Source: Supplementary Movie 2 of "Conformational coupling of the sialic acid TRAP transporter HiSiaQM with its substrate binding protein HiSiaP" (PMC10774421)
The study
The authors engineer cysteine pairs into HiSiaPQM of Haemophilus influenzae so that disulfide bonds can hold its parts in chosen conformations. They then use single-molecule TIRF microscopy to study how the soluble substrate-binding protein (HiSiaP, P-domain) interacts with the membrane part (HiSiaQM). No cells are filmed.

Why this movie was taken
It tests a HiSiaQM double-cysteine mutant designed to be locked outward-facing, in a supported DOPC lipid bilayer. Spots are wild-type P-domains labelled with AF647, seen near the coverslip; no sialic acid (Neu5Ac) is present. Left: mutant not pre-treated with oxidant. Middle: after 1 mM H2O2 for 10 min, to form disulfides. Right: after 1 mM DTT for 10 min, to reduce them. The label "UP #1" probably means OFS #1 (A492C/L512C), but the paper does not define it. Camera exposure was 10 ms per frame; no clock is printed, and playback speed and contrast matching between panels are not stated. Scale bar 3 µm.

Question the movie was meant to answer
Does the number of P-domain spots at the bilayer differ between the three conditions, and if so how?

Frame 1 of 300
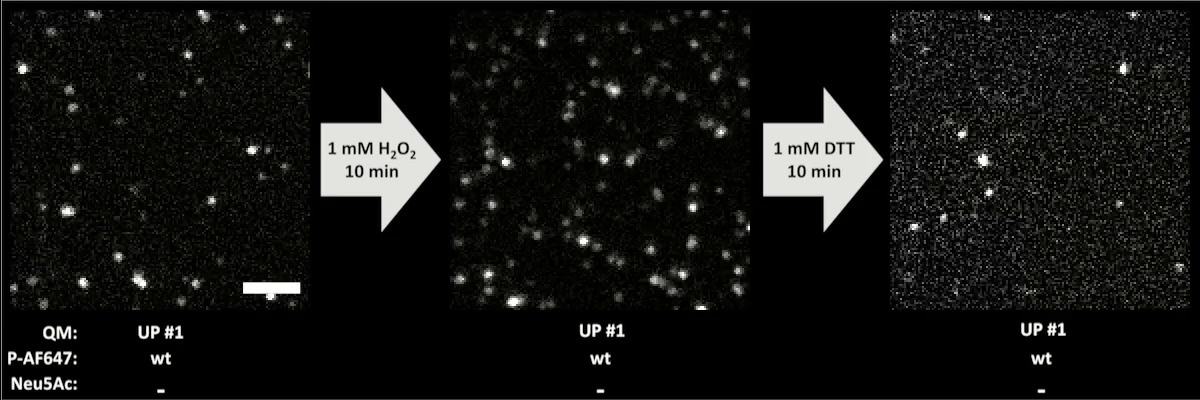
HiSiaPQM is a two-part sialic acid importer. In the bacterium, the soluble P-domain captures Neu5Ac in the periplasm, closes around it and delivers it to the membrane-embedded QM. From other work, QM is thought to act as a sodium-driven elevator, carrying the substrate from an outward-facing to an inward-facing state. Here purified QM sits in a DOPC bilayer, and its cysteine pair should hold the elevator outward once oxidized. The test is whether that lock changes how well QM retains wild-type P-domain without Neu5Ac, when P should be mostly open. In earlier bilayers with native QM, leaving out Neu5Ac only halved the binding events [PMC9352664], so open P can dock.

P-domains are already at the bilayer in all three conditions, but in unequal numbers: about 35 clear spots before oxidation, some 80 to 100 after H2O2, and only about 12 after DTT. A protein this small diffusing freely in solution would smear out within 10 ms, so these compact spots are probably P-domains slowed by QM or by nonspecific sticking. The increase fits disulfide-locked QM offering a better docking surface, and the drop after reduction suggests this is reversible. The grainier DTT background hints at stretched contrast, which should not hide spots, although bleaching or loss of P-domain could also lower the count. One frame cannot show how long each P-domain stays or whether it moves.

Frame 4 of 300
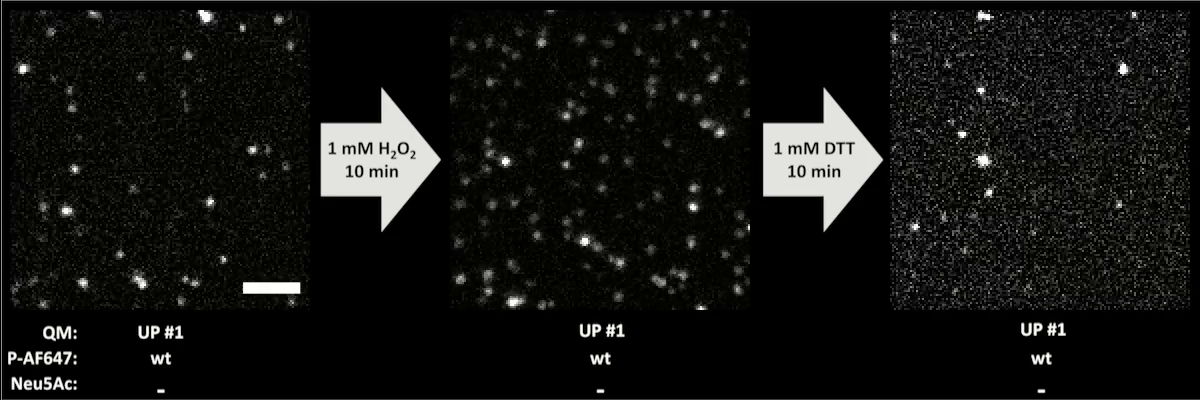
P-domains in all three conditions mostly stay where they were, so most are held at one place for at least the three or so camera exposures covered here. Free P-domain would have left within one exposure, and QM moving freely in fluid DOPC should have shifted visibly. Most anchors are therefore probably QM molecules pinned by the glass support, although P stuck directly to the surface would look the same. Not all are pinned: after H2O2, one dim P-domain signal right of centre creeps about 0.3 µm, as expected for P riding on a QM that can still diffuse.

A few sites do turn over. One P-domain appears and persists in the untreated bilayer, another does so after DTT, and several dimmer ones appear among the crowd after H2O2. A spot at the edge of the DTT field fades out, through unbinding or bleaching. Some oxidized-panel spots dim without vanishing, which may reflect dye fluctuation or loss of one of several overlapping P-domains.

This turnover is small beside the differences between conditions, so the ranking of H2O2 over untreated over DTT holds.

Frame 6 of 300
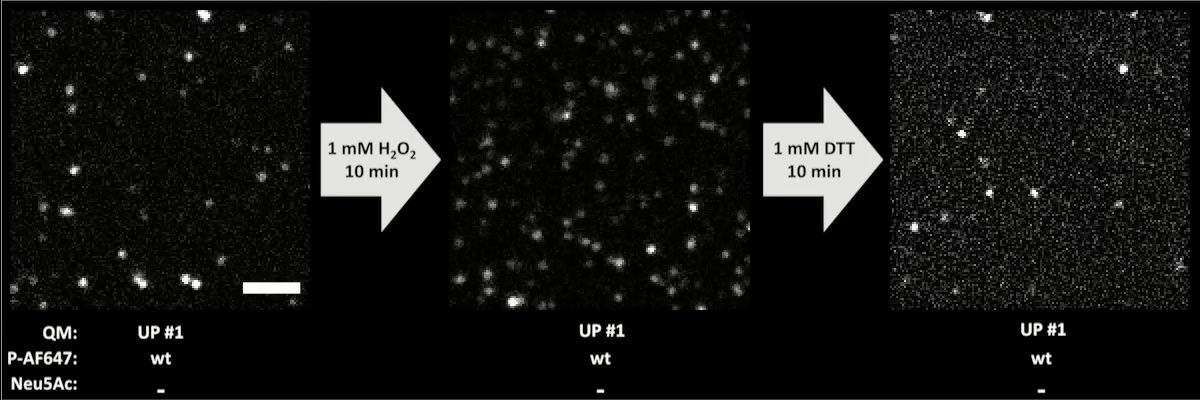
P-domains exchange at single sites in all three conditions while most neighbours stay put. After DTT, the brightest site drops sharply within one frame and is almost gone by the next, a second site nearby fades to a trace, and a new P-domain appears at a previously empty site, faint at first and then bright. The untreated bilayer loses one clear spot and most of another, while a close pair near its lower edge brightens. After H2O2, two strong spots dim and one new site lights up and stays.

The abrupt losses suggest one or a few dyes leaving or going dark. Sites that light up probably mark new docking, so fluorescent P-domain seems still available after DTT, which weakens complete loss of P as the reason for its low count. Dye blinking could mimic both, and thiols are known to promote dark states in AF647-type dyes, if any DTT remained. The ranking is unchanged.

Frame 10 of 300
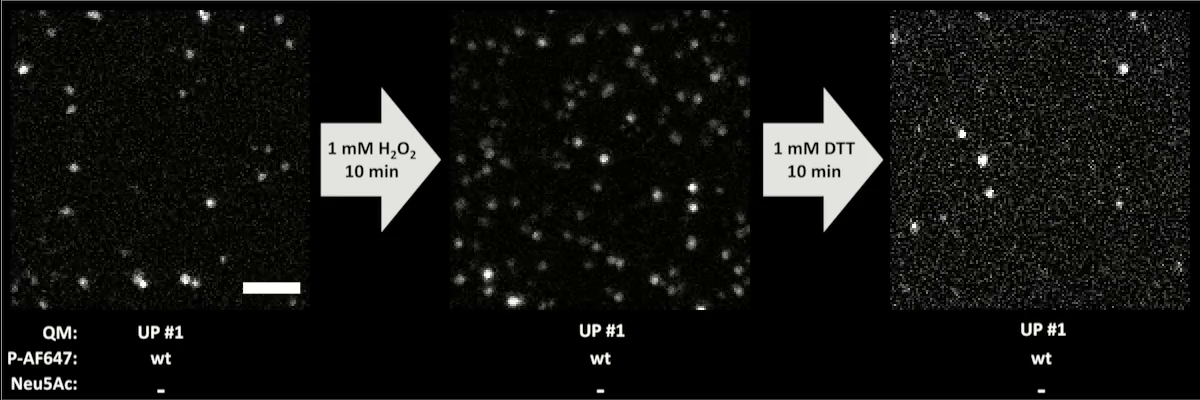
P-domain signals keep switching on and off, mostly at stationary sites, in all three conditions, so the lock seems to change how many sites are occupied rather than freeze the P-domains in place. After H2O2, one site near the middle lights up abruptly and stays on for the rest of the interval, two others brighten at the end, and two strong ones fade. The dim signal right of centre keeps moving, about 0.4 µm further while staying compact, so this P-domain is probably carried by a mobile QM. The untreated bilayer loses one clear spot and several weaker ones, while one faint site strengthens.

After DTT, one P-domain signal holds steady, halves, then vanishes, as expected if it left or went dark partway through an exposure. Nearby, a site that had lingered as a faint trace suddenly becomes bright. Because it never clearly emptied, a dye leaving a dark state is as plausible as fresh docking, which weakens my earlier inference that free P-domain remains after DTT.

The ranking holds, but whether oxidation speeds binding or slows release remains open.

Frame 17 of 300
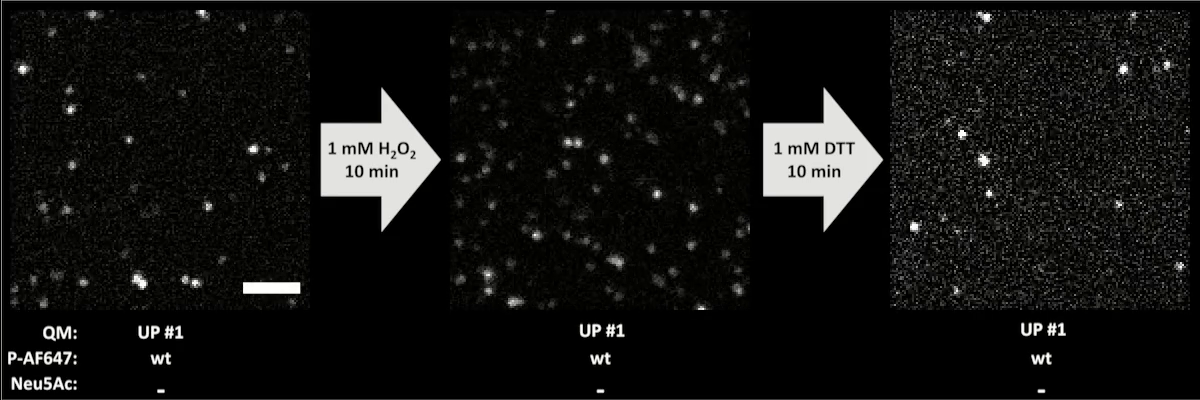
P-domains keep reaching or relighting stationary sites in every condition, and one central site after H2O2 shows the cycle directly: it dims, nearly disappears, then returns at the same place. Its anchor, probably a pinned QM, therefore outlasts the signal, although a dye entering and leaving a dark state would look identical. Beside it, two other signals appear together; one fades within a couple of frames while the other persists, so apparent stays vary even on oxidized QM.

In the untreated bilayer, a P-domain signal near the lower edge is weak at first, flares for a couple of frames and goes dark. Since its site never clearly emptied before the flare, this may be dye fluctuation rather than a brief docking.

After DTT, a site empty at the start of the interval lights up and stays on, and another appears late. This partly restores the case that fluorescent P-domain remains available there, making depletion a weaker explanation for the low count. The ranking still holds, with roughly a dozen sites after DTT.

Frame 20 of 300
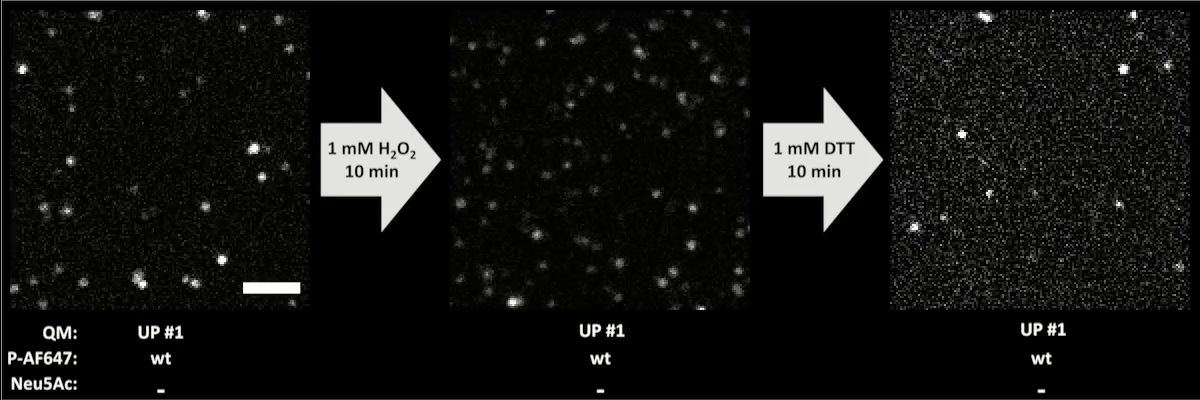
P-domains leave, or their dyes go dark, independently at individual sites in all three conditions, while most neighbours hold. In the untreated bilayer, one P-domain signal in the left-hand cluster creeps about 0.2 µm while its neighbours stay put, so a bound P-domain there is probably riding on a mobile QM. Another brightens for a frame and is absent from the next. A third, faint at first, turns bright abruptly at the end. As it was never clearly empty, that jump could be a second P-domain docking close by or a dye recovering, so it is not clean evidence of fresh binding.

After H2O2, a close central pair and a neighbouring signal drop sharply within one frame and do not recover. The oxidized QM therefore probably raises average occupancy without trapping P permanently, as expected if the disulfide lies within QM and P docks noncovalently.

After DTT, a bright P-domain signal dims and then vanishes, and a weaker one also disappears, leaving roughly ten. The ranking holds, but bleaching could cause any of these losses, so dwell times cannot yet be compared.

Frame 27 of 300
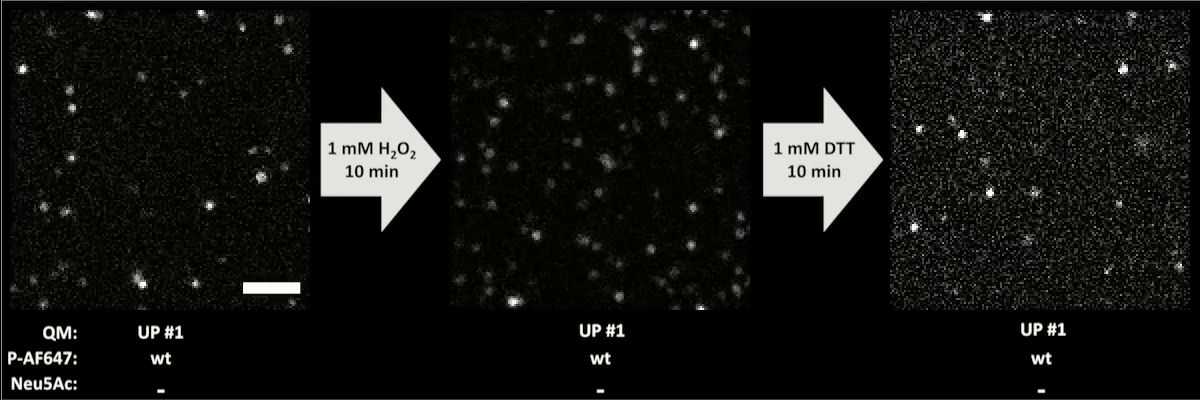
P-domains keep sampling the bilayer after DTT, but many visits there are brief, so reduced QM may simply hold P poorly. One P-domain signal beside an existing site lasts about two frames. Another persists for several frames and is gone by the end, while a third returns where only a trace was seen earlier. A new bright signal near the left edge and some faint ones appear late, alongside a broad, blurred patch that may be a P-domain moving during the exposure or lying slightly off the surface. Depletion of P therefore looks less likely, whereas the few steady, bright DTT sites could be nonspecific sticking.

In the untreated bilayer, one strong signal decays to a trace over several frames, and two neighbouring sites flicker, one returning brighter; rebinding and dye dark states remain indistinguishable.

After H2O2, individual signals brighten and fade, but several dozen sites remain occupied. The ranking holds despite slightly more signals after DTT.

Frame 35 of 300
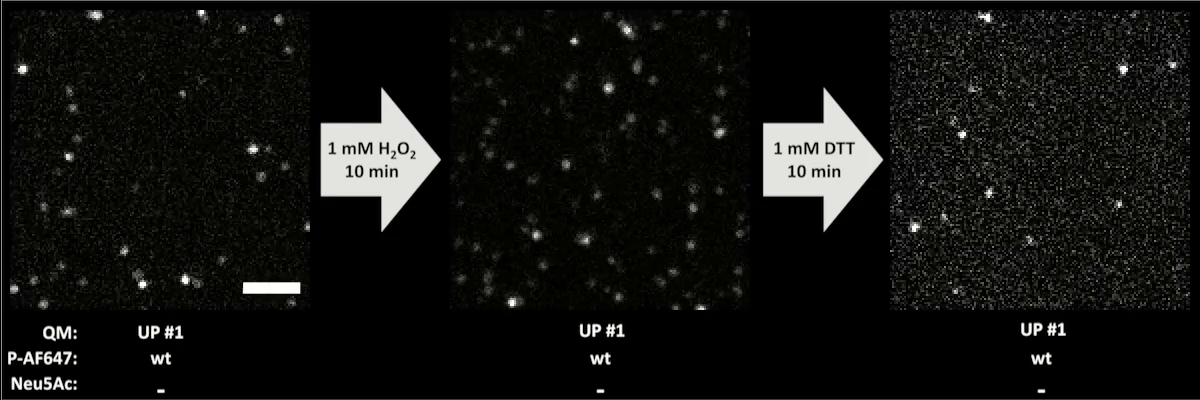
P-domains continue to exchange, mostly among stationary sites, and the untreated bilayer shows how switching neighbours can mimic movement. One bright P-domain signal beside the right-hand cluster vanishes within one frame as a faint site there turns bright and stays so. The first site later relights dimly where it had been, so these are probably two separate anchors rather than one drifting QM; true drift appears instead as a continuous creep. Elsewhere, a P-domain signal fades over a few frames and is lost, another appears near the lower edge and persists, and one seen only briefly may be a failed docking or a blink.

After H2O2, strong central signals are lost while new ones light up and remain, keeping several dozen sites occupied: oxidized QM apparently sustains occupancy through turnover.

After DTT, the P-domain that recently appeared at left holds for several frames, then disappears abruptly, and the blurred patch is soon gone. A dim signal that has just appeared below the central sites remains. The count returns to about ten, so the earlier small rise was transient and the ranking holds.

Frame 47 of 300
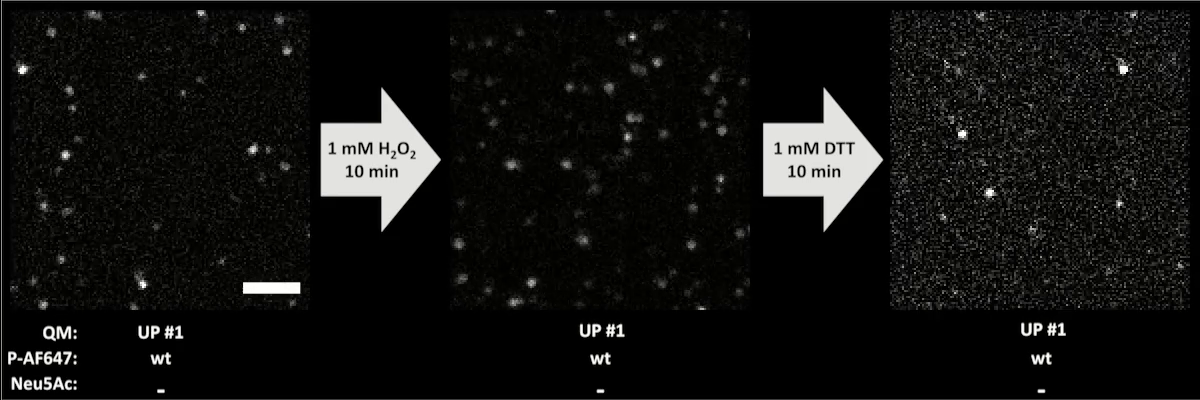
P-domains, or their dyes, switch on and off over very different times at neighbouring anchors. In the untreated bilayer, one P-domain signal near the left-hand cluster arises where none was visible, brightens and fades within several frames, as expected for a short docking. At the right-hand cluster, a weak site disappears, returns much brighter and abruptly goes dark. Near the lower edge, another intensifies and then fades while a neighbouring pair is lost. These swings in brightness could be overlapping P-domains or dye photophysics, so each flash is not necessarily one binding event.

After H2O2, the brightest lower-edge signal persists, while a strong one in the lower left dims within a few frames and is finally lost. Others strengthen and remain, so turnover continues without emptying the bilayer.

After DTT, the left-hand signal lasts about half the interval before vanishing. The dim signal below the central sites wanders about 0.6 µm without disappearing, so this P-domain is probably on a mobile QM or sliding along the bilayer rather than making a brief contact. Three bright sites persist, possibly nonspecific or longer-lived complexes. About ten clear sites remain, so the ranking holds.

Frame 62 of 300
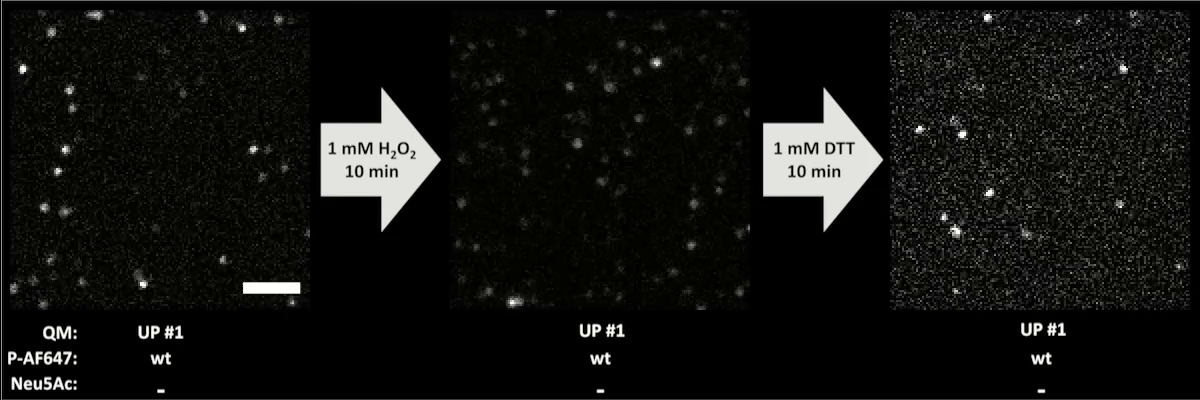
P-domains on oxidized QM show repeated use of one anchor especially clearly: a central signal present at the start is lost, the site stays empty for several frames, then it relights, becomes the brightest in the bilayer and is gone two frames later. Return to the same position fits a pinned QM accepting another P-domain, though dye recovery is not excluded, and the extra brightness may mean overlapping P-domains. Nearby, the long-lived pair is lost as its faint neighbour strengthens, probably a separate anchor.

In the untreated bilayer, one P-domain signal near the top brightens and persists, while lower ones last from a few to roughly ten frames. The drifting one in the left-hand cluster creeps another 0.3 µm.

After DTT, a signal at the upper edge appears and stays, while several others start faint and strengthen late, including two close neighbours. The wandering signal is still visible. The count is about ten, so there is no sign of progressive depletion. The three steady bright sites remain. H2O2 still has the most signals, roughly fifty against about thirty untreated, although many are now dim; its early excess is shrinking fastest.

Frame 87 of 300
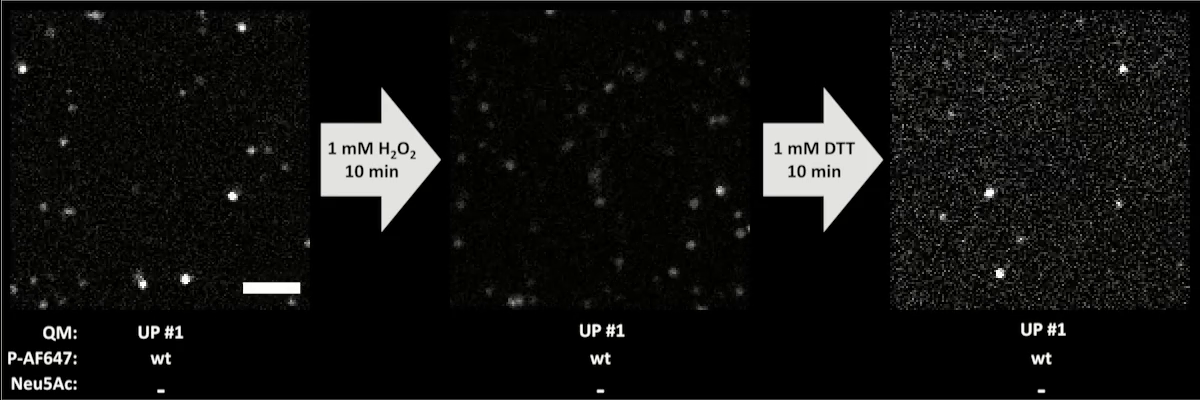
P-domains continue to cycle through a limited set of anchors after DTT, so low occupancy there still looks like poor retention. One left-hand site empties, relights at the same place and empties again. A bright neighbour holds for about half the interval and is then lost, while a new P-domain signal starts faint near the lower edge and becomes bright. Two bright sites persist throughout, so nonspecific sticking could explain those but not the signals that turn over. About seven clear sites remain.

In the untreated bilayer, the drifting P-domain in the left-hand cluster has now travelled about 1.5 µm since the recording began, while a stationary neighbour has moved less than 0.05 µm. A complex can therefore stay bound while it diffuses, probably with its QM. Near the lower edge, a signal appears, lasts several frames, disappears and returns brighter; another lights up abruptly below the right-hand cluster as left-hand signals fade. Rebinding and dye recovery would look alike.

After H2O2, the brightest upper signal vanishes and one near the right edge strengthens. Below the centre, another wanders as a mobile complex would. Many remaining signals are dim and fewer are distinct, perhaps through bleaching, but oxidized QM still carries the most P-domains.

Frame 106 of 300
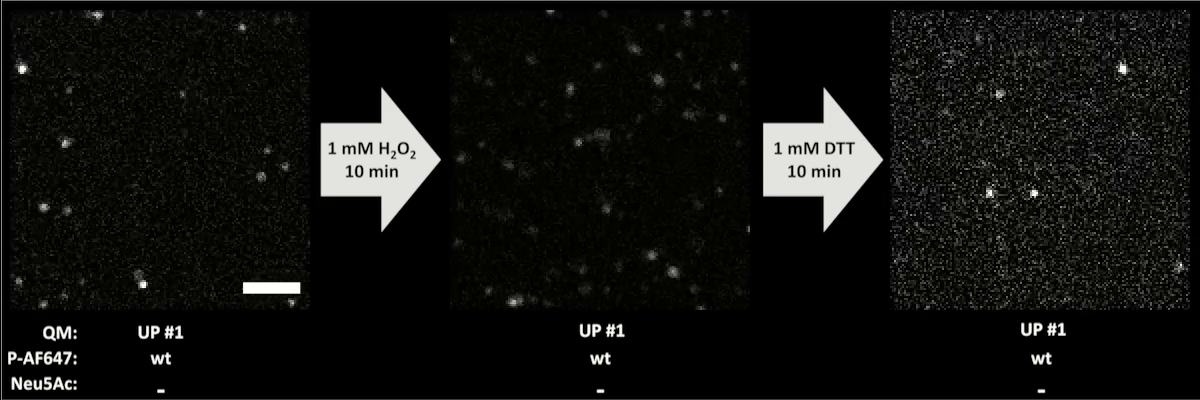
P-domains remain poorly retained after DTT, where short visits at different sites largely account for this interval. One central signal appears bright, dims and is gone after a few frames, and the bright one near the lower edge is also lost. Beside a persistent bright site, another P-domain signal starts as a trace, strengthens, dips and recovers at the same position. That rise may be docking completed on a pinned QM or dye fluctuation. A long-occupied right-hand site goes dark in the last two frames. About six clear signals remain, too few for such a dip to prove depletion.

In the untreated bilayer, the bright P-domain near the right-hand cluster vanishes early, and a different anchor nearby lights up only briefly. One of two lower-edge signals is lost while its neighbour persists.

After H2O2, the bright right-hand signal dims, recovers and nearly disappears as central and lower sites strengthen. Blurred signals also shift from frame to frame across the upper half, so some P-domains there are probably diffusing with QM or sliding between contacts. Replacement at other anchors keeps oxidized QM the most occupied.

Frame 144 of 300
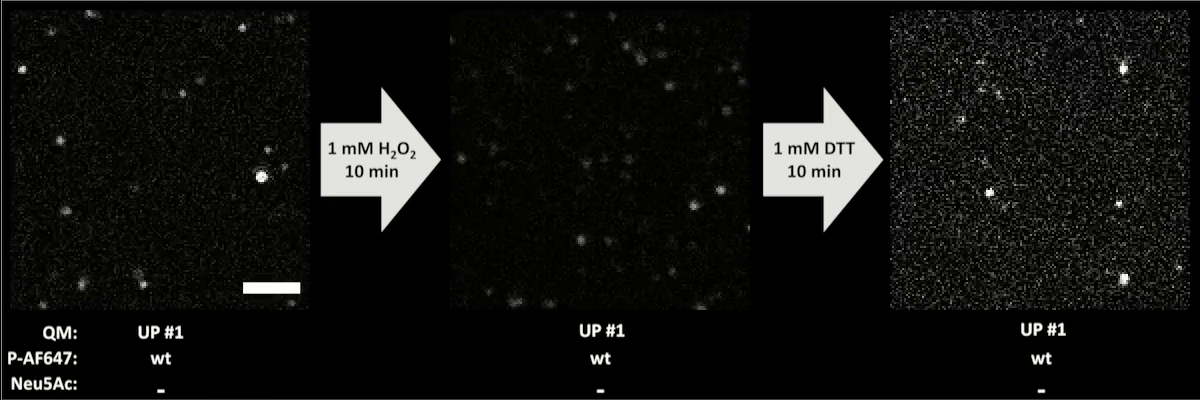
P-domains return to old anchors and find new ones after DTT, and some hold well, so reduced QM does not always lose P quickly. Early in this interval one of the neighbouring central pair vanishes, while the right-hand anchor that had been dark for only a couple of frames relights and stays. A gap that short fits dye recovery better than fresh docking. A brighter P-domain signal later appears below it at an empty place and persists to the end. The lost central signal was a recent arrival; its long-lived neighbour remains. About seven clear sites remain, with a few faint ones that come and go.

In the untreated bilayer, one right-hand anchor brightens, dims, then flares far above every other signal. That is probably several P-domains or an aggregate at one place, so spot brightness is a poor measure of bound QM. Several left-hand and lower signals fade or disappear.

On oxidized QM, two central P-domains light up together and later fade, while a lower signal flares briefly and a right-hand pair is bright at the end. Some upper signals keep shifting position, as mobile complexes would. Many others are now dim, perhaps through bleaching, but roughly thirty remain against fewer than twenty untreated.

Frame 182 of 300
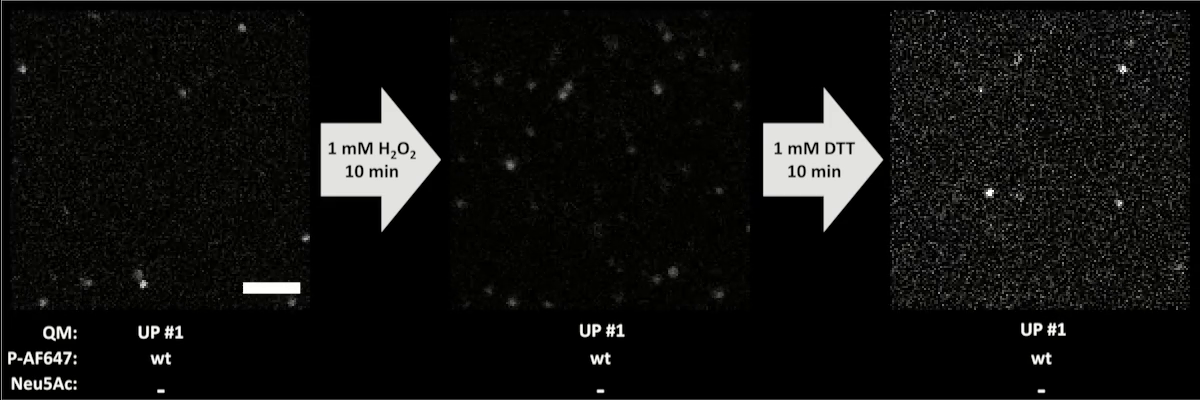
P-domains continue to turn over on oxidized QM without emptying it. A left-central signal arises, goes dark and later returns at the same place, fitting rebinding to a pinned QM or dye recovery. A close upper-central pair lights up late and stays, and a lower-right signal strengthens and lasts almost throughout, replacing several that disappeared early.

In the untreated bilayer, the flaring site drops to near background, returns just as bright, then goes dark. Several independent dyes would rarely switch together, so my aggregate explanation looks weaker; one multiply labelled P-domain or complex coming and going is as plausible. The drifting left-hand P-domain turns back about 0.7 µm the way it came before it is lost, as random diffusion would allow. About ten clear signals remain.

After DTT, the recently arrived lower P-domain holds for about two-thirds of the interval and vanishes, while another visits only briefly near the centre. Late on, a faint signal near the top moves almost a micrometre in several frames, so P-domain can travel along this bilayer too. About six clear signals remain. Bleaching may contribute to both declines, but the advantage of oxidized QM is again obvious.

